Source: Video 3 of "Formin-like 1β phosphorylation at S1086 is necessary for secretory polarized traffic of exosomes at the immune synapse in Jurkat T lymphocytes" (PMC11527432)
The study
The authors ask how FMNL1β, an actin-regulating protein, and its phosphorylation at serine 1086 act at the immune synapse, the contact between a T cell and an antigen-presenting cell. They silence all FMNL1 isoforms and express silencing-resistant YFP-tagged versions.

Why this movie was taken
To follow two S1086 mutants in living cells. Top panel: S1086A (cannot be phosphorylated); bottom panel: S1086D (mimics phosphorylation). Yellow is the YFP-FMNL1β mutant in control Jurkat clone C3 (scramble shRNA) with endogenous FMNL1 silenced. Blue is the CMAC dye in Raji B cells, which were attached to the slide and pulsed with the superantigen SEE to serve as antigen-presenting cells. Widefield time-lapse fluorescence, 60x oil objective, channels merged. Each panel has a printed clock, 00:00 to 14:35, read here as min:s (the units are not labelled). Playback is 7 fps; the file repeats frames (about 20 distinct of 80). No scale bar is given.

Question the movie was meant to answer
Where is each FMNL1β mutant in the T cell over time when Raji cells are present, and do the two mutants differ?

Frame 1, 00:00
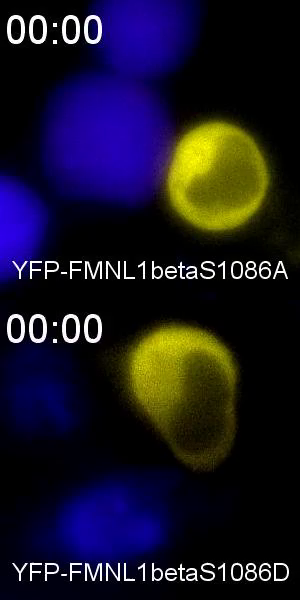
The Jurkat T cell has to recognise a Raji B cell as an antigen-presenting cell and build an immune synapse against it. SEE carried on Raji MHC class II crosslinks the T-cell receptor. In other work, the signalling that follows drives T cells to spread, remodel cortical actin and swing the centrosome and secretory vesicles toward the contact. FMNL1β, a formin, nucleates and elongates actin filaments. Formins of this family are held inactive by contact between their two ends; S1086 lies in the C-terminal region, in a sequence like that around FMNL2 S1072, whose phosphorylation relieves the inhibition (PMC7890359). The experiment asks whether locking this site "off" (S1086A) or "on" (S1086D) changes where the protein goes.

At the start, both mutants are mostly diffuse in the cytoplasm and largely excluded from the nucleus, with no sharp cortical band. The S1086A cell is round and abuts a Raji cell, and its brightest cytoplasm already lies on that side; its nucleus sits off-centre, away from it. That signal may simply reflect cytoplasmic volume, especially in widefield, rather than recruitment. The S1086D cell is pear-shaped, probably motile or deforming, and has no clear contact with either Raji cell in view. Its nucleus fills the narrow end, which points toward the nearer Raji cell, so FMNL1β-S1086D starts at the pole away from that cell. Neither cell yet shows a mature, FMNL1β-enriched synapse.

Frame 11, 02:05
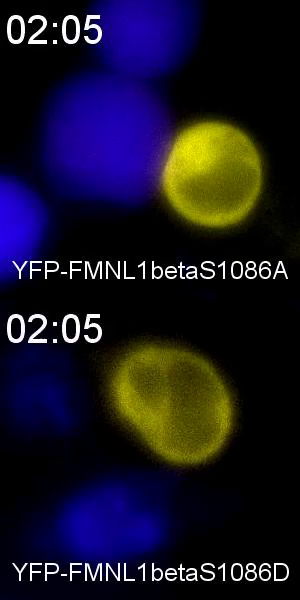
The S1086D T cell is remodelling its whole body within two minutes, which suggests an active actomyosin cortex but not yet a committed synapse. Its narrow end has filled out, turning the pear into an oval, while its other side has bulged toward the more distant Raji cell, cutting that gap by about a third. It still touches neither Raji cell, and the one facing the former narrow end remains the nearer. The broad cytoplasmic mass seen earlier has been redistributed, with the cell's total signal almost unchanged: FMNL1β-S1086D now forms a shell around two dim compartments separated by a brighter strip. These are probably lobes of an indented nucleus, although one could be a large vacuole. The brighter rim may therefore be cytoplasm squeezed against the membrane rather than cortical recruitment, and a tilt or focus change could contribute.

The S1086A cell stays round and moves slightly closer to its Raji partner. Its nucleus has turned or shifted, leaving the main cytoplasmic pocket still partly facing the Raji cell. FMNL1β-S1086A has not gathered into a distinct band at the contact, so neither mutant shows clear synaptic enrichment.

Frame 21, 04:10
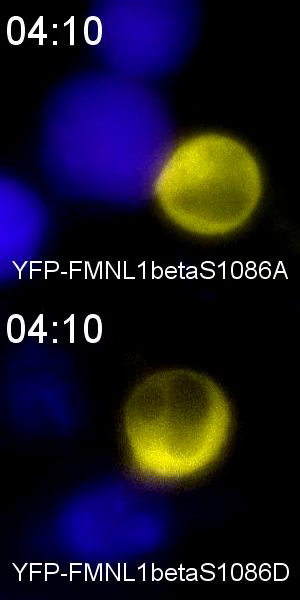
The S1086D T cell has polarised toward the nearer Raji cell: within about two minutes it has rounded up and moved up to that cell's edge, and FMNL1β-S1086D now forms a thick crescent on the Raji-facing side, reversing its bias at the start. The two dim compartments lie at the opposite pole under only a thin rim, so the cytoplasm has probably shifted to the front as the nucleus moved, or the whole cell has rotated. TCR-driven polarisation would produce this, but the centrosome is unlabelled. The crescent is brighter than any region before, yet the cell's total signal has hardly changed, and it is broad and runs up one flank away from the Raji cell. Local recruitment is possible, but thicker cytoplasm in a rounded cell could explain much of it. The Raji dye picture is unchanged since 00:00 and looks like one held image, so a close or early contact is a safer reading than a mature synapse.

The S1086A cell has slid slightly along its Raji partner and drawn out a blunt point at the contact, suggesting adhesion or a local protrusion. FMNL1β-S1086A remains spread through the cytoplasm, without a comparable front-loaded crescent.

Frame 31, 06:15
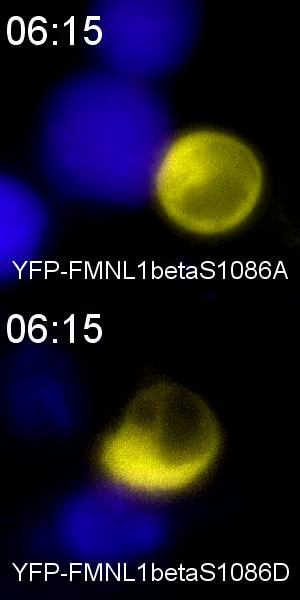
The S1086D T cell is now pushing its cytoplasm onto the Raji cell, the kind of spreading expected as a synapse forms. A broad lobe has bulged out along the Raji-facing side, and its margin meets or overlaps the Raji edge, although that outline still has not changed since 00:00 and the partner may have moved. The nuclear compartments stay at the far pole under a very thin rim. FMNL1β-S1086D has largely left the flank that was bright before and fills this lobe, so the Raji-facing half is now about twice as bright as the rear half. The cell's total signal is nearly unchanged, so the protein has moved within the cell. Actin-driven protrusion at the front, perhaps with contraction around the nucleus, could do this. The signal still fills the lobe rather than forming a thin band at the membrane, so displaced cytoplasm remains as plausible as specific recruitment.

The S1086A cell has lost its blunt point and rounded up against its Raji partner, so that protrusion was transient. Its nucleus has shifted slightly away from the contact, and FMNL1β-S1086A is modestly brighter in the Raji-facing cytoplasm, without a distinct synaptic band.

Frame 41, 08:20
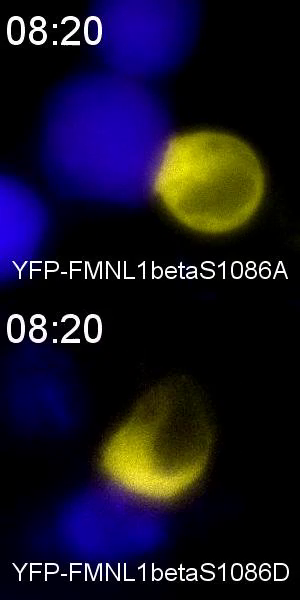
The S1086A T cell is now fitting itself to the Raji cell: its rounded margin has flattened into a nearly straight face, as expected when adhesion and cortical remodelling widen a young contact. FMNL1β-S1086A has not become more concentrated there. It is about a quarter brighter along this face than around the rest of the rim, evenly along most of its length, and its peak still lies deep in the cytoplasm between contact and nucleus, where the main pool has faced the Raji cell since the start. The pale tint at one corner of the contact is Raji dye overlapping the T cell rather than extra FMNL1β. The nucleus stays on the far side. In this cell, then, blocking S1086 phosphorylation has not prevented a close contact, although centrosome polarisation and secretion cannot be judged here.

The S1086D cell keeps its front lobe against its Raji partner while its rear narrows and draws out, stretching the larger dim compartment along the front-rear axis. Rear contraction or traction from the anchored front could do this, as could a tilt of the cell. FMNL1β-S1086D remains concentrated toward the Raji cell, brightest near that edge but still filling the lobe, so displaced cytoplasm is not excluded.

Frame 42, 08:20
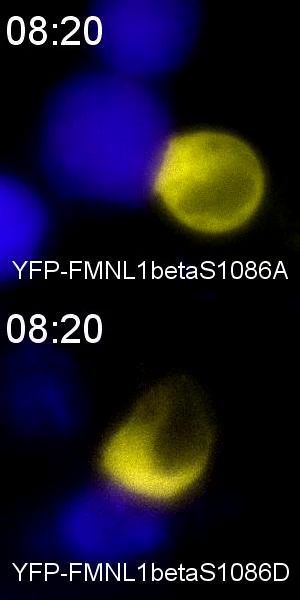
Neither T cell has advanced, because the clock still reads 08:20 and this is a repeat of the same time point. The unchanged contacts therefore cannot be taken as evidence that either synapse is stable. At this moment the S1086A cell still holds its flattened face against the Raji cell, with FMNL1β-S1086A slightly brighter there, and the S1086D cell still has its FMNL1β-filled front toward its Raji partner and a drawn-out, dim rear. Whether either accumulation persists, as a maturing synapse would require, or fades like the S1086A cell's earlier protrusion, has to be judged from the next distinct time point.

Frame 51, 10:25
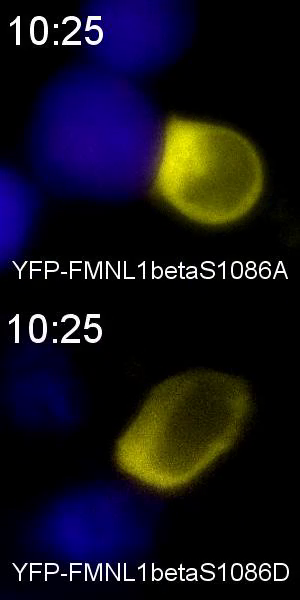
The S1086A T cell is consolidating its contact. Its face on the Raji cell has widened into a broad, slightly concave margin with one angular corner, as actin-driven spreading and adhesion would produce, and it has stayed against a partner whose edge has moved away by about a tenth of a T-cell diameter. The nucleus has shifted further to the rear, and FMNL1β-S1086A now fills a bright wedge between it and the contact, strongest toward the angular corner. The Raji-facing half is about 1.6 times as bright as the rear half, up from about 1.4 and the strongest bias so far, with total signal little changed. This strengthens the case for polarisation. However, the wedge reaches deep into the cell, so it may be pooled cytoplasm, perhaps around an unlabelled, repositioned centrosome, rather than protein recruited to the membrane.

The S1086D cell has loosened its contact: its front has drawn back, leaving a faint gap from its Raji partner. The Raji dye picture is updated here for the first time, dimmer and displaced, so the partner may have moved earlier and the moment of separation is uncertain. The rear has broadened, and the front pool of FMNL1β-S1086D has dimmed and thinned, leaving one bright corner that still faces the partner. The earlier lobe therefore looks more like probing than a settled synapse, although a tilt or focus change could contribute.

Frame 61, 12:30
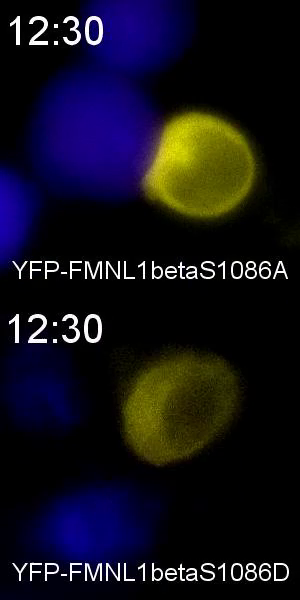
The S1086D T cell has let go of its Raji partner: it has rounded up and moved away, widening the faint gap to roughly a third of a cell diameter. Its front pool of FMNL1β-S1086D has dispersed, leaving a dim, broad crescent on the flank beside the nucleus. This flank faces the second Raji cell, still nearly half a cell diameter away, so it could mark a turn toward a new target or only where cytoplasm is thickest. Release supports transient probing, with loss of adhesion and cortical relaxation probably letting the cytoplasm redistribute. The whole cell is dimmer and blurrier: its total signal falls by about a fifth in this step while the S1086A cell's does not, so defocus, perhaps as the cell lifts, explains the loss better than bleaching.

The S1086A cell keeps its contact but reshapes it. The angular corner has retracted, while a small foot spreads along the Raji cell from the opposite end. FMNL1β-S1086A has shrunk from a deep wedge to a smaller pool between contact and nucleus, brightest in a nuclear indentation, where a centrosome could sit, though none is labelled. Contact-side bias therefore persists, weaker than before and without a clear membrane band. With one cell per mutant, the different outcomes cannot be assigned to S1086.

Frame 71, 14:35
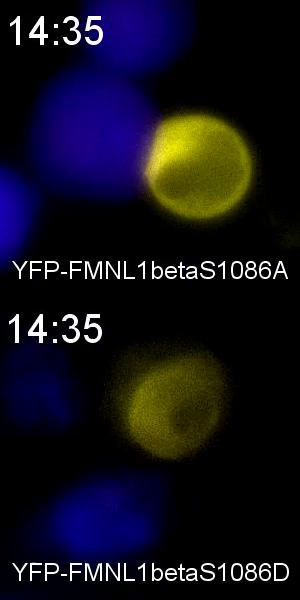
The S1086A T cell stays against its Raji partner to the end of the recording but is still reshaping the contact: the small foot has pulled back and the Raji-facing margin has become rounder, so that spreading was transient. A lobe of its nucleus now reaches toward one end of the contact, and FMNL1β-S1086A is confined to a narrower wedge beside it that meets the other end. The pool's shape follows the nucleus, which favours displaced cytoplasm for much of the signal. The pale strip along the contact comes largely from overlap with the Raji dye; FMNL1β itself peaks about a fifth of a cell diameter inside the margin, so no membrane band is evident. Its bias toward the Raji cell is now about what it was at the start.

The S1086D cell remains detached. Its dim nuclear region is smaller and more eccentric, and FMNL1β-S1086D fills a broad crescent on the opposite flank, which still faces the second Raji cell across a clear gap rather than its former partner. Haze beyond that flank is probably out-of-focus cell body or a protrusion.

S1086A thus shows a lasting, modest contact-side bias, S1086D a stronger but temporary one, but this pair cannot establish an effect of phosphorylation.

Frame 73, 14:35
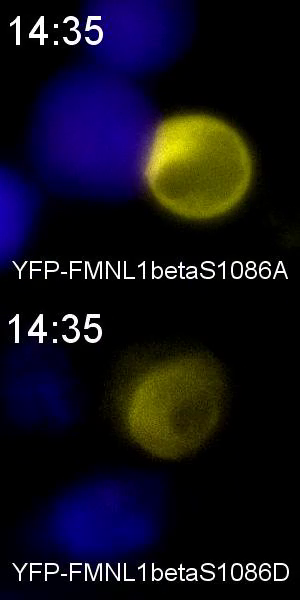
Neither T cell has changed, because the clock still reads 14:35 and this is the same final time point held on screen. The S1086A cell's contact and the S1086D cell's detachment therefore gain no extra support from looking steady here.

The recording ends with FMNL1β-S1086A pooled between nucleus and Raji contact, and FMNL1β-S1086D in a broad crescent not aimed at its former partner. The S1086A cell has a lasting close contact with biased FMNL1β, but the movie carries no marker of a functional synapse, such as centrosome position, F-actin clearance or secretion. The S1086D cell's release could equally reflect weak antigen engagement by that one cell. Separating displaced cytoplasm from true recruitment would need a free cytosolic fluorophore in the same cell, and linking either outcome to S1086 would need many conjugates alongside wild-type FMNL1β.

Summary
A Jurkat T cell whose receptor is engaged by SEE on a Raji cell is known from other work to spread, remodel its actin and turn its centrosome toward the contact. FMNL1β, an actin-assembling formin, is followed here with S1086 either blocked (S1086A) or mimicking phosphorylation (S1086D).

The S1086A cell already abutted its Raji partner at 00:00, with its brightest cytoplasm on that side. It pushed out a transient point at 04:10, flattened against the Raji cell by 08:20 and widened the contact by 10:25, when its FMNL1β bias peaked. It then kept reshaping the contact until 14:35, with FMNL1β-S1086A pooled between nucleus and Raji cell.

The S1086D cell began elongated, without clear contact and with its FMNL1β at the pole away from the nearer Raji cell. It rounded up and moved to that cell by 04:10, filled a Raji-facing lobe from 06:15 to 08:20, loosened at 10:25 and had separated by 12:30. Its FMNL1β-S1086D then lay in a dim crescent facing the second Raji cell across a gap. Synapse function was not reported in either cell.

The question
The movie answers this partly. Both mutants are mainly cytoplasmic, and both can be biased toward a Raji cell: S1086D at 04:10–10:25, its Raji-facing half reaching about twice the brightness of the rear, and S1086A throughout, at about 1.3–1.4 times with a brief rise to about 1.6 at 10:25. Neither S1086 substitution therefore prevents the protein from being found at the contact side. The difference is in timing and persistence: the S1086D bias is lost as the cell detaches (10:25–12:30), whereas S1086A keeps both contact and bias. Loss alone is not distinctive: in the companion wild-type movie, FMNL1β in a control C3 cell gathers beside the Raji cell at 07:20 and has largely spread out again by 09:10. One cell per mutant, with different starting contacts, cannot tie the difference to S1086. Recruitment is also unproven, because the signal mostly fills thick cytoplasm beside the nucleus and peaks inside the S1086A margin, not along it. The Raji dye picture appears held from 00:00 to 08:20, so the exact times of S1086D contact and separation are uncertain.

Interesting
1. The nucleus appears to set where FMNL1β pools. In the S1086A cell the pool changes shape with the nucleus (10:25–14:35). The association is fairly clear, its cause is not. A nuclear dye and a free cytosolic fluorophore, imaged in 3D, would separate displaced cytoplasm from recruitment.

2. The S1086D cell polarised, then let go within minutes, and its crescent ended up facing the second Raji cell. This could be weak antigen engagement, failed adhesion, a turn toward a new target or an effect of the mutation. I am confident of the separation, and have low confidence in any cause. Contact lifetimes across many conjugates, with wild-type FMNL1β, calcium imaging and a no-SEE control, would test it.

3. The S1086A cell's brightest pool sat in a nuclear indentation facing the contact at 12:30. It could surround the centrosome, or simply be thick cytoplasm there; the centrosomal reading is speculative. A live centrosome marker, with a cytosolic reference, would show whether FMNL1β concentrates there and whether the centrosome reaches the contact.

